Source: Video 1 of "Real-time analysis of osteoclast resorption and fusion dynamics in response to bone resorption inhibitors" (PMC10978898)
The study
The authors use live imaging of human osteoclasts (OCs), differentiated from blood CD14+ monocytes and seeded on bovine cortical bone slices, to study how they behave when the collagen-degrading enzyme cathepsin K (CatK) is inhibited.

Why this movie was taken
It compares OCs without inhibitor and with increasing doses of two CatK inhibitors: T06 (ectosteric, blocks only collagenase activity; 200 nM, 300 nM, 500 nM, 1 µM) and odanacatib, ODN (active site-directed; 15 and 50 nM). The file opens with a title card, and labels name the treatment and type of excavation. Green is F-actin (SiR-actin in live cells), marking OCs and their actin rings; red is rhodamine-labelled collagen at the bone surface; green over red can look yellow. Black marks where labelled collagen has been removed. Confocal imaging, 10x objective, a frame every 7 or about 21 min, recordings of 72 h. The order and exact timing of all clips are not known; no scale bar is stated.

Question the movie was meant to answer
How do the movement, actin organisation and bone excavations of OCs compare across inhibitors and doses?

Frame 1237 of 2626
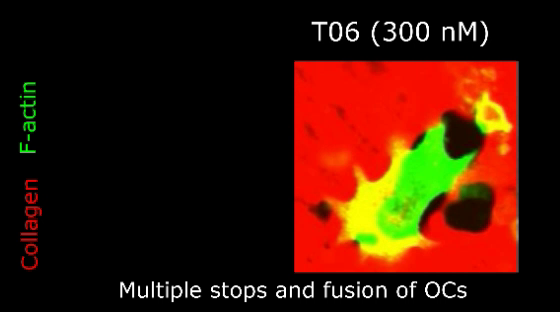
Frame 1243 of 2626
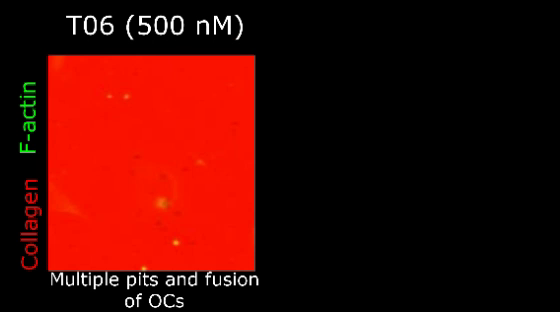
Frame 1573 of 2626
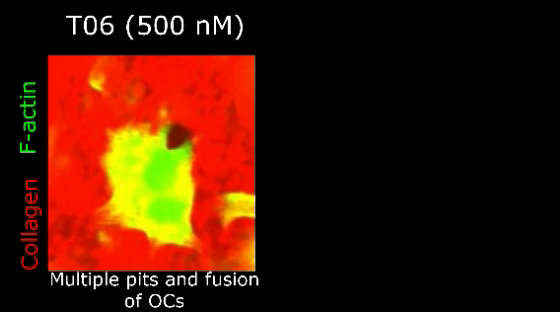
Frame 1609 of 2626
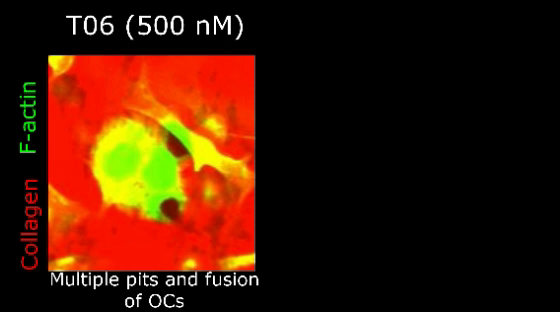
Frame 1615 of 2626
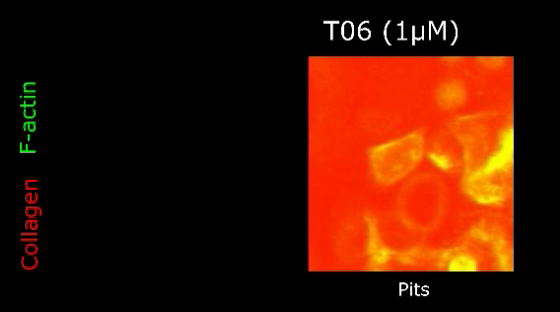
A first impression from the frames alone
Apparent fusion precedes a switch from small stops to broad advancing excavation despite inhibitor. Seen: at 300 nM T06 a cell leaves small pits and one two-lobed pit, joins a group of neighbours, and a larger cell then clears bone while advancing (1122-1237). At 15 nM odanacatib two ringed cells are replaced by one oval belt, a third merges, and scattered patches become a broad moving excavation (2019-2239). Inference: merging could pool enough uninhibited cathepsin K, or enough membrane and acid-secreting machinery, to let collagenolysis keep pace again. Fusion would then be a route around partial inhibition. The likely fused cell at 500 nM T06 still makes separate pits, which suggests a dose limit or argues against the idea. Larger cells may also simply resorb more.

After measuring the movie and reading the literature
Merged bone-eating cells dig wider despite the drug
In two clips, bone-resorbing cells partly blocked by a drug appear to merge and then clear a broad moving area instead of small pits, but most other merger clips show no clear switch, and the paper already reports that fusion speeds resorption.

Osteoclasts dig pits while stationary and trenches while moving; blocking cathepsin K favours pits. The first reader proposed that merging lets partly inhibited cells return to broad, advancing excavation.

What the idea needs cannot be tested here: unfused cells of matched size and nuclear number at one dose, blocked fusion, and labels proving fusion. The clips were also selected by the authors.

The described order of events is visible in 2 of the 4 merger clips of this movie. At 300 nM T06 a cell completes a two-lobed pit, joins ringed neighbours at frames 1091-1101, and a roughly threefold larger cell later advances behind a crescent; clearing rises from 30 to 51 pixels per frame, with a pause at 1181-1211. At 15 nM odanacatib two rings become one oval, a third cell is absorbed, and clearing rises from about 10 to 70-77 pixels per frame. The rise begins before the third outline is absorbed, and the rate dips just afterwards. No cuts or threshold choice explain this.

The wider count is weak. A clear switch after merging appears in 3 of 9 clips that I judged, including one Video 6 clip of unlabelled dose. Four show none: 200 nM was already clearing broadly and still shows separate rings, 500 nM makes separate pits, and two Video 6 clips keep their mode. Two Video 5 clips are unclear. Conversely, a large 300 nM cell in Video 2 broadens its excavation with no evident merger. Figure 2 matters most: at these doses roughly half of events are trenches anyway, and most trenches begin as pits. Pit followed by trench is therefore expected without fusion.

Size is a second rival. At 300 nM, clearing per footprint falls and clearing per square root of footprint is unchanged. The paper argues the opposite from trench elongation and pit enlargement across donors; my one clip cannot overturn that, and the odanacatib clip does not cleanly agree.

The source paper already reports the core: fusion during resorption raises speed by 30-50%, roughly doubles near IC50, accompanies pit-to-trench transition, and may compensate for lost collagenolysis, without offsetting the overall loss. It shows these clips in Figure 1. PMC7504560 had linked nuclear number to eroded surface.

I conclude that the sequence is real in two clips and that merging probably helped output. Whether it caused the change of mode cannot be told, pooled cathepsin K is untested, and little is new.

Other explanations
1) Normal pit-to-trench course at partial dose, coinciding with merger (about 45% as the account of the switch). For: Fig 2A,D, control 1 acceleration, Video 2 cell. Against: Fig 7 pre/post difference, though I found no statement of time-matching. 
2) Size only: a larger cell clears more area without faster collagenolysis per unit front (about 45% as a sufficient account of the rate gain; compatible with 1). For: 300 nM scaling. Against: Fig 7D,E faster elongation, from which the authors exclude size; footprint is a crude proxy; ODN at 2046-2076 exceeds its size scaling. 
3) Contact or overlap rather than fusion, cells adding their own excavations (about 20%). For: no membrane label; third ODN cell already digging. Against: one lasting outline and crescent; authors' label. 
4) Threshold, display or splice artefact (under 5%). Against: no cuts, four thresholds agree.

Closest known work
PMC10978898 (source; opened, long passages and all main figures): same clips, fusion raises speed, dose dependence, compensation hypothesis. Left over: only the size-scaled rate and the small clip tally here. PMC7504560 (opened by passages): nuclei per osteoclast correlate strongly with eroded surface; no inhibitor. PMC7460581 (opened by passages): active CatK explains roughly 70% of trench prevalence; no fusion during resorption. PMC4665108 (opened by passages): CatK inhibitor reduces trenches to 0-10% of resorbed surface; no fusion rescue. PMC12266958 (opened by passages; abstract): both inhibitors prevent the pit-to-trench shift in co-culture; fusion search hit only references. PMC11446546 (search opening only): larger cells made by more fusions resorb more.

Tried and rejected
Splices, red drift and threshold do not explain the two clips. A first area count included text and frame pixels; repeated with tighter boxes (small constant offsets remain). Control trench rates (38.4 and about 11 px/frame) vary too much, with possibly different scales, to benchmark a rescue. Centroid speed did not separate before from after. My first report counted Video 5 as a repeat; on closer view it shows no clean switch, so I withdrew it. The 200 nM clip, added as a third partial-dose test, came out against a switch.

